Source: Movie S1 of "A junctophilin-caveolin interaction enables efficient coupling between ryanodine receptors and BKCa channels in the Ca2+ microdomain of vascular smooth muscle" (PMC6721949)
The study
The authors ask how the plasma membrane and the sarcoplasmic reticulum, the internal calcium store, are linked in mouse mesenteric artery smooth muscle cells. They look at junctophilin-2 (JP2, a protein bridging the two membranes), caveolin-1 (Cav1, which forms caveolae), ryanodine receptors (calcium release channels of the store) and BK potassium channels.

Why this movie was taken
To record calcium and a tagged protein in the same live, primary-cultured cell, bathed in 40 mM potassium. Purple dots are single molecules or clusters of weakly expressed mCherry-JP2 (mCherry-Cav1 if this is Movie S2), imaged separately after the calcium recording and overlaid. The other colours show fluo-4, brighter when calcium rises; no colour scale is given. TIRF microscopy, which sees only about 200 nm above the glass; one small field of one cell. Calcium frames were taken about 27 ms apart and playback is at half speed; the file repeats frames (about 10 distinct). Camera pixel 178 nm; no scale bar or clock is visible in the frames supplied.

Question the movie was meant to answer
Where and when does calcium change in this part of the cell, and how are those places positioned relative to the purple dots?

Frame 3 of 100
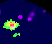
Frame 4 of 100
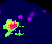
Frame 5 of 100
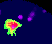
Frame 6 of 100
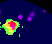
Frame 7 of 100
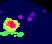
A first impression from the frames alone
The calcium release site is fixed against one tagged junctional spot throughout the event, and the summary reports it fires again. Seen: the fluo-4 rise touches this tagged spot in frame 3, the core surrounds or adjoins it through frames 4-9, and the last residue in frame 11 still lies on it. The summary reports three later events at the same place (frames 52-55, 61-69, 98-100), which are not on these sheets. Known: ryanodine receptor clusters produce sparks where the store lies close to the plasma membrane. Inference: this spot probably marks a stable store-plasma membrane junction with a release cluster in or beside it. It is one site in one cell, so chance co-location is not excluded.

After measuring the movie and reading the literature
One recurring calcium site beside tagged caveolin
In one small patch of one artery muscle cell, calcium flashed four times in under three seconds at nearly the same place, about half a micrometre to one side of a caveolin-tagged spot, and the authors already report such sites across many cells.

Arterial muscle cells release calcium from their internal store in brief sparks, and the authors asked how close these lie to tagged junction or caveola proteins. The reader proposed that one tagged spot marks a stable release site that fires repeatedly.

The tests that would show the tag matters cannot be run here: there is no perturbation movie, the tag layer is one static image taken afterwards, and neither store nor receptors are imaged. The distance test that could be run came out against a site centred on the tag: 0 of 4 onset cores lie within the paper's 0.37 um under ten ways of measuring. Only a measure biased by the overlay colour put one of four inside.

The recurrence itself is real, in one cell. Four of four events (frames 2-12, 52-55, 61-69, 98-100) begin within 0.20 um rms of each other, 0.48-0.62 um up and left of the tag centroid. Calcium touches this tag in 26 of 27 active frames and the other tags in none. The active frames are all different, so this is not looping. The tag is Cav1, not JP2, since the field is Fig. 4D.

Release is also not one point. A detached lower, untagged patch appears in three of four events, weakly in one, and event 3 fades around rather than on the tag. Thresholded, saturated colours could split one cloud, so separate release clusters remain an inference.

The JP2 movie repeats the pattern in two of two events, again with the core off the tag, up and to the left. A shared direction in both movies makes misregistration a serious rival for the offset; differing sizes argue against one fixed shift, but two fields cannot decide. Chance proximity also stays open: a random point lies within 0.5 um of a tag 6.6% of the time, four events are one placement, and the authors picked the field.

My best explanation is a recurrent ryanodine-receptor spark site (about 80%) that may share a membrane patch with this tag (about 45%). The receptor identity rests on the paper's drug result.

The source paper already contains the finding: Fig. 4D shows event 1, Fig. 4E and Table S2 give distances and densities over 15 Cav1 cells, and 146 sparks from 67 sites imply repeated firing. JP2 knockdown raised spark frequency, so firing did not fall silent. Repeated sparks at one artery site are known. What is left is an offset and a lower patch in one cell, neither secure.

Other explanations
Channel misregistration as the cause of the offset (about 35%). All 6 onsets in both movies are displaced up, and nearly all left, of their tag; the tag image was taken separately, and I found no registration correction in the Methods passage read. Against: the sizes differ (0.49-0.71 um and 0.81-1.14 um, tag-masked), and a real site need not be central. It cannot be tested from these files. A corrected shift could also bring the site onto the tag, which would favour the reader.

Chance proximity (about 25%). Four events at one site are one placement. A random point in this field lies within 0.37, 0.5 and 0.62 um of a tag 4.0%, 6.6% and 9.3% of the time. The authors chose this field as an example, so these are not p values. Table S2 argues against chance for the population, not for this site.

Several release clusters in turn (about 50%, compatible with the main explanation). For: the lower patch in 3 of 4 events; event 1 lasts 11 frames, about 0.30 s, and peaks about 5 frames after onset, against a mean time to peak of 51.8 ms. Against: thresholding can cut one cloud into islands; the lower patch has no onset of its own outside these events except a few pixels in frames 16 and 20.

Looped or copied frames (under 3%): active frames are all distinct.

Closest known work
Nearest: PMC6721949, the source (opened). Same field, same first event, same conclusion pooled over cells. Left over: only the repeated events in this example, the one-sided offset and the lower patch, none secure.
PMC3170618 (opened, passages): artery muscle sparks at individual sites, 2.6 Hz per site; same recurrence, no tag.
PMC2638024 (opened, passages): repeated sparks and oscillations at the same site in retinal arteriole muscle; no tag.
PMC10205181 (opened, passages): recurring spark sites in heart cells lying between RyR2 clusters, several clusters firing in turn; similar to offset and lower patch, but cardiac and super-resolved.
PMC6815135 (opened, passages): JPH2-RyR2 colocalisation in cerebral artery muscle; knockdown leaves sparks unchanged.
PMC6930021 (opened, passages): review of arterial sparks and caveolae.

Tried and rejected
Looped events: rejected. JP2 identity: rejected. Centroids that keep tag pixels: set aside because overlay colour pins values at 1.00 on the tag; they gave onsets of 0.21, 0.50, 0.44 and 0.49 um, so 1 of 4 within 0.37 um. Re-measured with nine tag-masked variants and one footprint-only variant in both movies: none brought any onset within the criterion. Chance model: calculated, not used as a p value. Not testable here: registration, tag movement during the recording, randomised tags over many cells, site position after JP2 or Cav1 loss. The supplement's figure images could not be opened; its text was read.

